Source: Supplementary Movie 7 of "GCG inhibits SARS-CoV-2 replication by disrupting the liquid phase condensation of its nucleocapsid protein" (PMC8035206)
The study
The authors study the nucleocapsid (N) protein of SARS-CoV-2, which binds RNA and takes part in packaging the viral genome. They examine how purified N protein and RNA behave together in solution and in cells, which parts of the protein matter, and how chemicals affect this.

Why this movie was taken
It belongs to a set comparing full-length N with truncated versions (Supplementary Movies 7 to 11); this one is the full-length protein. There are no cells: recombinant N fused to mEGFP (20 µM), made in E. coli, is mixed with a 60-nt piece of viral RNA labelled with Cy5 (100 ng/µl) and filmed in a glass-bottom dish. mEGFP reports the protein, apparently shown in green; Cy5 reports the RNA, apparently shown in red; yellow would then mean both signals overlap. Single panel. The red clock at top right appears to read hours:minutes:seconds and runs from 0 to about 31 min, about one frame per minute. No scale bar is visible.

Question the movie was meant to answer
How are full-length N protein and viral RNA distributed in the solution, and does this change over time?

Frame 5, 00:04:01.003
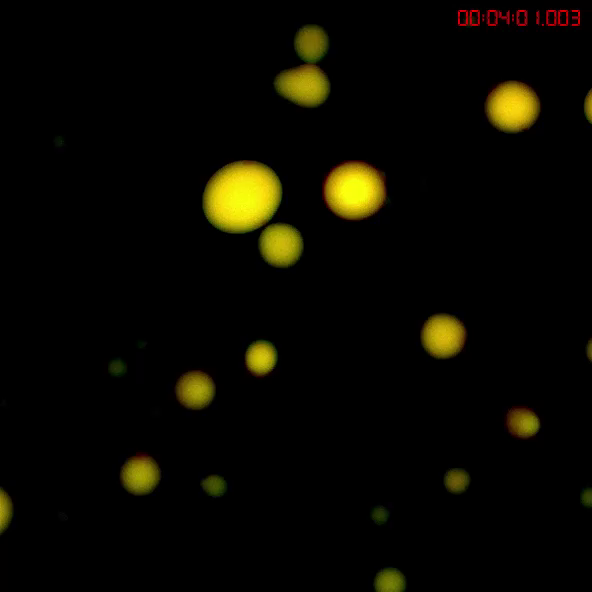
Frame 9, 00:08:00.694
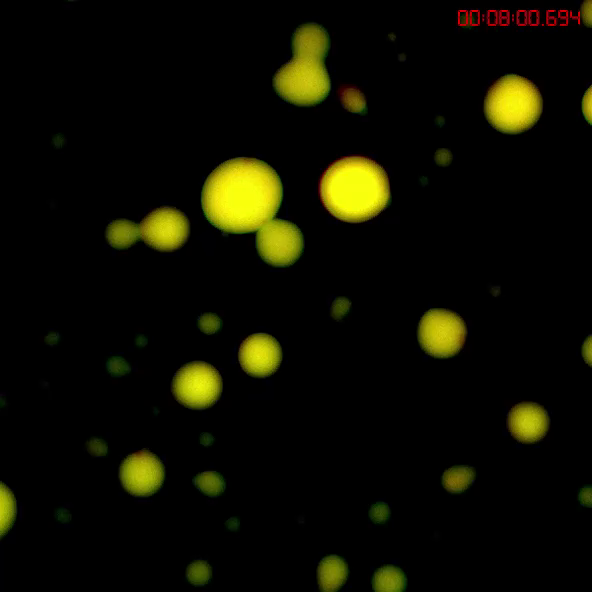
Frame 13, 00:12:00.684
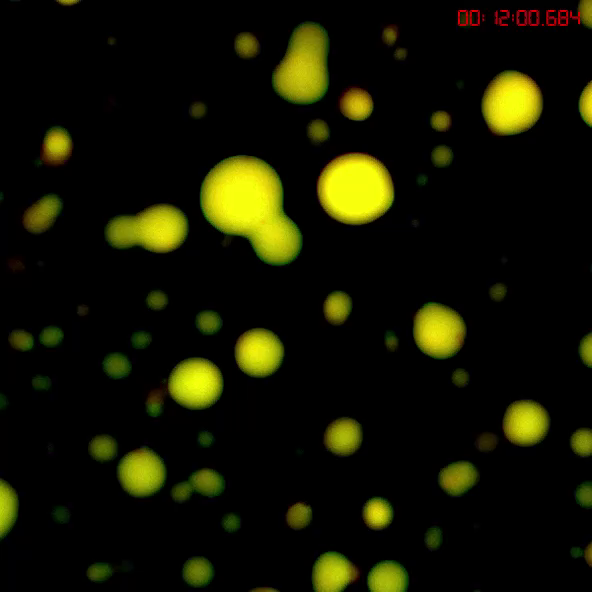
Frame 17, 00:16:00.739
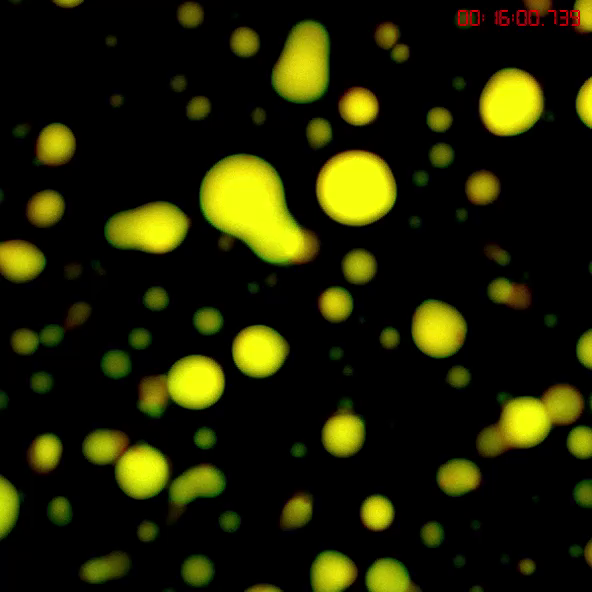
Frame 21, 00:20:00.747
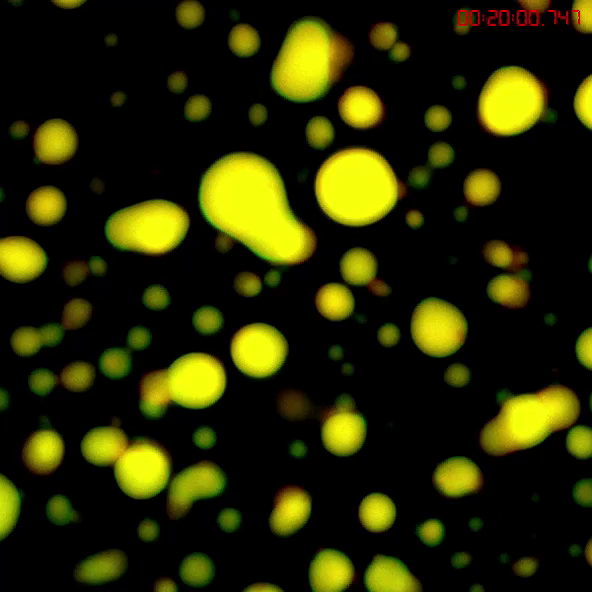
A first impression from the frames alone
Arriving condensate changes from smooth single spheres to irregular, branched masses. Most newcomers up to about 8 min appear as single round droplets. The central mass at 25-26 min, a lumpy arrival right of centre at about 27 min, a tapered small body below the central cluster from about 28 min, and a dim upper-left web late in the movie are irregular when first seen. If these formed in suspension, glass pinning cannot explain their shape on arrival. Their irregularity would then reflect droplets that collided in solution and fused more slowly than they sank. That could separate ageing or higher bulk crowding from the glass effects that confuse the shapes of residents. Known elsewhere: N-RNA droplets can lose mobility over time. Alternative: several landings within the one-minute frame gap only look like one mass.

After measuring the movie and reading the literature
Late droplet arrivals: shape change not established
Droplets of coronavirus N protein and RNA that land early on the dish floor are mostly round and a few late arrivals look irregular, but of four named late examples one was seen being assembled from a smooth droplet on the crowded floor, only one was a nearly free irregular body at first sight, and no sister movie shows the same change.

The claim is that late-landing droplets are irregular because they fuse too slowly in suspension. The tests it needs, imaging above the glass and frames faster than one minute, cannot be run here. Those that can be run do not support it: at matched size, irregular free-standing arrivals are 3/33 before and 3/11 after mid-movie (p=0.15), and 0 of 3 comparable movies repeat the change.

A weak form of the pattern is visible. Early free-standing newcomers are mostly round (19 of 21); late ones are 4 of 8 at one threshold but 7 of 8 at a higher one, and only the axis-ratio trend survives both.

Of four named examples, one was assembled in view: the central mass starts as a dim, blurred spot, resolves as a smooth oval, then meets residents and gains a lobe. One, the upper-left web, is at least four separate bodies later linked. One, right of centre, appears within a minute as lobed material bridging residents. Only the tapered body at frame 29 is nearly free and irregular at first sight.

The last three could include loose clusters from the fluid. Near-simultaneous neighbouring landings exceed chance late in the movie, but solely because of frame 28. One event is not a trend. Misshapen bodies also land early: here at frame 2, in Movie 1 and in Movie 12, where the trend reverses (8/24 early, 2/21 late).

My preferred account is ordinary settling onto a crowded floor (covered area 1.7% to 42%) with slow merging. It is shown for one example and inferred for the rest. Several measurements count against it or leave it incomplete: simulated round discs on the late field did not give the observed touching shapes, and red tint, which I had taken as height above focus, does not fade consistently after landing. Late newcomers in this movie are redder than residents (12/17 against 1/18 early), unexplained and not repeated in Movies 12 or 13. An early lump in Movie 1 rounded in four minutes while the late mass did not, but that mass is tied to many neighbours.

The source paper shows the crowded late field and slow fusion (Figs 1, 3, 4; Supplementary Fig. 4) and, in passages searched, does not discuss arrival shape. The nearest paper, PMC8553124, already reports settling, 90-second fusion and irregular N-RNA condensates set by RNA type. What remains new is an unestablished age effect.

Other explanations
1. Ageing or slower fusion in suspension (about 7%). For: axis ratio declines with time in this movie; the late right mass does not regularise (solidity 0.84 at frame 27, 0.75 at 32, new contacts included) whereas an early Movie 1 lump goes from axis ratio 0.70 to 0.91 in four frames; late newcomers are redder than residents (12/17 v 1/18 early), which could be composition or focus. Against: matched-size p=0.15; 0 of 3 repeats, Movie 12 opposite; the redness shift is not repeated in Movies 12 and 13; the tapered body does regularise (0.70 to 0.81); relaxation comparison confounded by neighbours. Needed and absent: suspended-phase imaging and age-resolved FRAP. 2. Loose clusters formed in suspension without any ageing (about 25% for at least one of frames 27, 28, 29; can coexist with the best explanation). For: frame-28 corner group landed in one interval. Against: single event; one plane; one-minute sampling. 3. Independent landings within one interval: not excluded; unlikely for the frame-28 group given the shuffled null. 4. Sideways drift or detachment from nearby surface: not excluded. 5. Threshold or clipping: explains the solidity trend (gone at threshold 60) but not the frame-27 lobes, visible in red alone.

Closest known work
PMC8553124 (opened), nearest: N-RNA condensates settle on the coverslip within 25 min; near-round, fusing in 90 +/- 30 s with polyC; asymmetric and non-fusing with long viral RNA. Same: settling N-RNA droplets, slow fusion, irregular forms. Differs: irregularity set by RNA, not arrival time. Left as new: only a possible change of arriving shape with solution age, which is not established here. PMC8924231 (opened): simulated ageing faster than fusion gives aspherical condensates. Listings only: PMC11788481, PMC8811844 (arrested coalescence); PMC7699647, PMC7820290.

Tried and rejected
Red tint as a height marker: failed across newcomers. Touching-newcomer shape: irregular 11/11 even early. Simulated discs: did not match observed touching shapes, p<0.05 in all three periods. Co-landing in Movie 1: p=0.0005, gone when one event per component is counted; in the main movie rests on frame 28. Solidity trend: gone at threshold 60. Early v late relaxation: confounded by neighbours.

